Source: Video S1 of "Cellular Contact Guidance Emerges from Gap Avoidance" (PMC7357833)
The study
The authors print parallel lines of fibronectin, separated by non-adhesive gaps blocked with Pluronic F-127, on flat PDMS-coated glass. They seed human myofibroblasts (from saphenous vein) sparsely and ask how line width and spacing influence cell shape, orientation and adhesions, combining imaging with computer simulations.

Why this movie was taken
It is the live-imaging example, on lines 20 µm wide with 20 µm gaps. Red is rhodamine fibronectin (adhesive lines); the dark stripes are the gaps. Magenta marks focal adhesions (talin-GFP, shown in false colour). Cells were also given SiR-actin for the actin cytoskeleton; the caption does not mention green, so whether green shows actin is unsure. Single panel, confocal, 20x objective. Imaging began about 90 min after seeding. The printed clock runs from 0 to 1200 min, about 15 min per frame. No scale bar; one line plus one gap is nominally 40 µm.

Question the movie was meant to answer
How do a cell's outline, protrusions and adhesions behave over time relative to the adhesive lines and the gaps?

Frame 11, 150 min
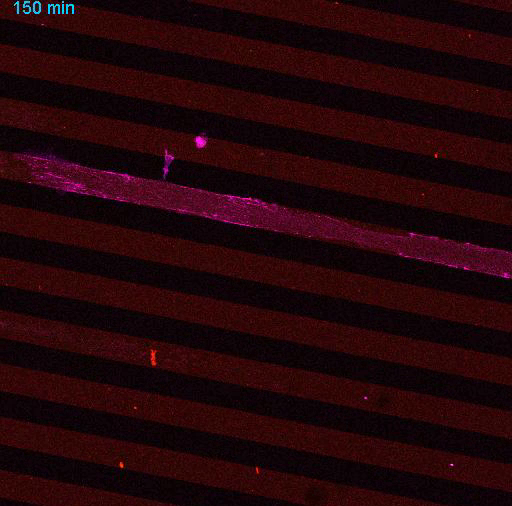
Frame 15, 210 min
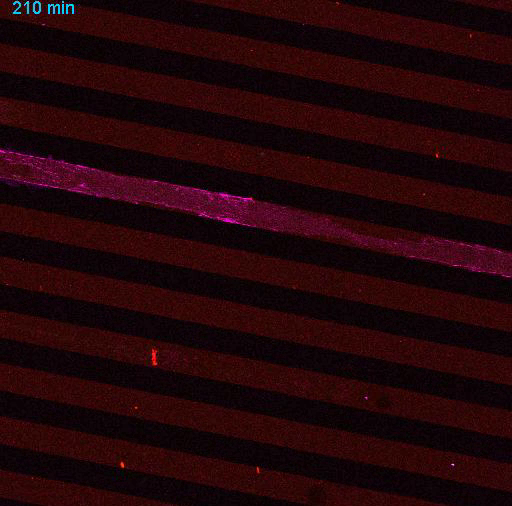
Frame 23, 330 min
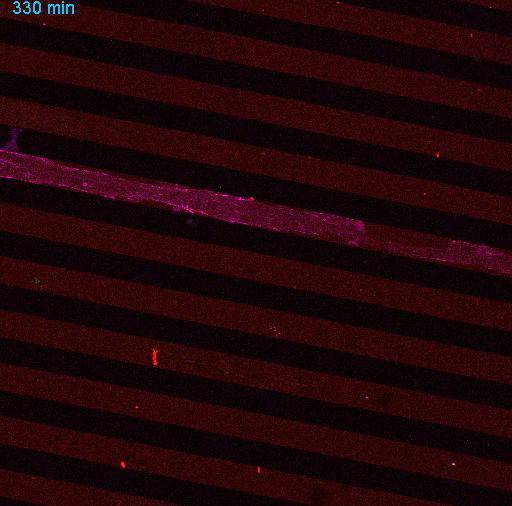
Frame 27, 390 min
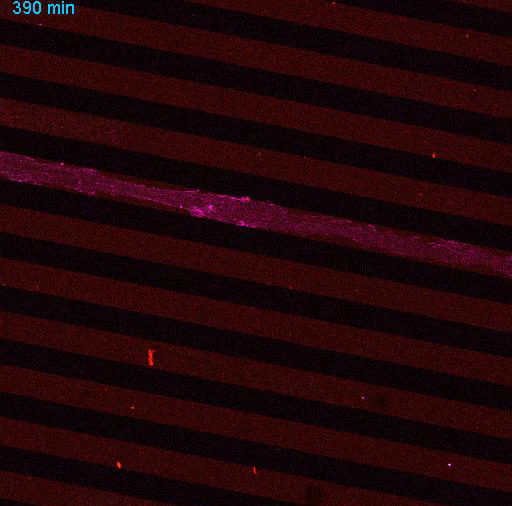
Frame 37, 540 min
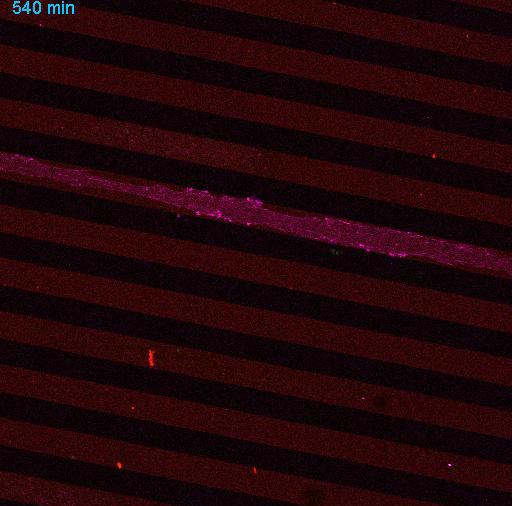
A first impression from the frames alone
Leading edge arises in mid-body, fills the waist, fails, then advances again. Seen: a blunt, full-width front with talin streaks advances into the waist at about 1 µm/min from about 285 min, its edges withdraw by 405 min, and a second front fills the stretch by about 495 min, while a dim strand continues ahead. Inference: either one cell crawls along or over another on the same line (cell-on-cell overlap, with repeated contact and withdrawal), or one cell reactivates protrusion in its own shaft. The roughly 2 h spacing between advances could be a protrusion-contraction cycle, but two cycles do not establish a rhythm.

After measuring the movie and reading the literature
A broad cell front refills a thinned bridge
In one movie, a full-width cell front pushed into a thinned bridge on a sticky line, stalled and narrowed, and the bridge was then refilled from both sides; whether one long cell or two neighbouring cells did this cannot be decided.

First, what cannot be settled: this file has no nuclear or membrane label, so whether one or two cells made this event is untested, and it is one event in one movie.

Seen. A talin-labelled body on a 20 µm fibronectin line thins in its middle and is then refilled. I straightened the line, corrected jitter and measured width and edge position. From 0 to about 270 min the stretch at 240-285 µm narrowed from 21.5 to about 8 µm. A blunt front, bright at its upper corner, then moved right from 223 µm (270 min) to 293 µm (360 min), at about 1.05 µm/min slowing to 0.53, and stalled about 50 µm short of the wide material on the right. By 435 min the stretch had narrowed to 9.2 µm. The tip did not run backwards: the sheet narrowed from its lower edge. From 405 min fronts came from the left and, unnoticed by the first reader, from the right, and the gap was filled by 495 min.

Inferred. I lean only slightly to two cells meeting on one line (about 55%). For it: the body covers about 8,000 µm² with one end out of view, above the largest single cell, near 6,500 µm², in Fig. 3C; the refilling was two-sided; and at division a mass to the right widened away from the rounding cell. Against it: one unbroken body at the start; one division and no third cell seen apart from it; the right-hand mass shrinks out of view by 915 min as a retracting arm would; and published aspect ratios reach about 28, so one cell could be this long. A single cell reactivating its shaft therefore stays at about 45%.

Lying over the strand is disfavoured: in 6 of 6 frames talin in the strand row behind the front was 8-28 units, where simple addition predicts 40-52. Cell thinning and optical sectioning could weaken this. Two advances do not make a rhythm.

The passages I read and main Figs. 1-5 do not describe the event, and Fig. S3 stops at 90 min. The nearest paper, PMC3773336, shows cells on 22 µm lines colliding, collapsing, sticking or passing; waves along shafts are known but faster. What is left as new is the particular sequence, probably ordinary. A nuclear label and two membrane colours would settle it.

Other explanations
A. One long cell reactivates protrusion in its own shaft: about 45%. For: unbroken talin from 0 min; the front begins just ahead of the brightest, possibly perinuclear, zone at about 180-190 µm, which later shifts right; only one division, and no more bodies afterwards than one division gives. Against: very large area, the opposed right-hand front, and the mass widening away from the dividing cell.

B. One cell on top of the other's strand (sub-case of two cells): disfavoured. If talin added, the strand row behind the front should read 40-52 units (strand ahead plus sheet). In 6 of 6 frames (20-25) it read 8-28. Limited optical sectioning and thinning could hide addition, so this is not proof. Passing beside, meeting end to end, or being the same cell all fit.

C. Artefact (drift, focus, bleaching, compression): rejected for the front. Jitter is at most about 3 px while the front moved about 90 px; total talin falls smoothly while the front appears locally.

D. A 2 h oscillator: not supported. Two advances only, and the second involved both sides.

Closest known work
Nearest, PMC3773336 (opened in passages): neural crest cells on 22 µm fibronectin lines collide, collapse protrusions and repolarise, or stick, or walk past. Same: fronts meeting on a line of similar width, with collapse or sticking. Differs: known separate cells, and no re-advance into a thinned bridge described in those passages.

PMC5161303 (opened in passages): a model in which walk-past means retracting on one side of the stripe and pushing forward on the other, as strand and front are arranged here. Differs: a simulation.

PMC5741660 (opened in passages): growth-cone-like actin waves along neurites at 2-3 µm/min, 2-3 per hour. The closest single-cell relative; this front is slower, rarer and spans a 20 µm line.

PMC7374753 (opened in passages): actin ruffles along elongated cells on suspended fibres at 6.58 µm/min. Much faster, on fibres.

PMC3206032 (not opened, abstract): integrin-adhesive ventral actin waves in several cell lines and mouse fibroblasts.

Left as new: only the particular sequence (slow full-width front, stall, narrowing, two-sided refill) in one myofibroblast preparation.

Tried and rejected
Tracking the front by the steepest talin drop jumped to the standing bright zone near 185 µm, so the upper-edge boundary was used. The upper-edge tracker also lost the front after 390 min and gave scattered small gaps, so later positions come from full-width limits and by eye. A transverse step near 185 µm was considered as a cell border, but its position scattered in raw frames and may partly be compression. The brighter patch at 240-280 µm at 0 min was considered as overlap: 59-62 units against 49-52 to its left and 33-42 to its right is less than a sum, and inconclusive. Counting cells by talin totals failed because both ends leave the view. Comparing the material before and after division failed too: 3,748 µm² in view at 825 min against 1,938 µm² for the respreading pair at 915 min, but the first is cut by the image edge and the second was still spreading.

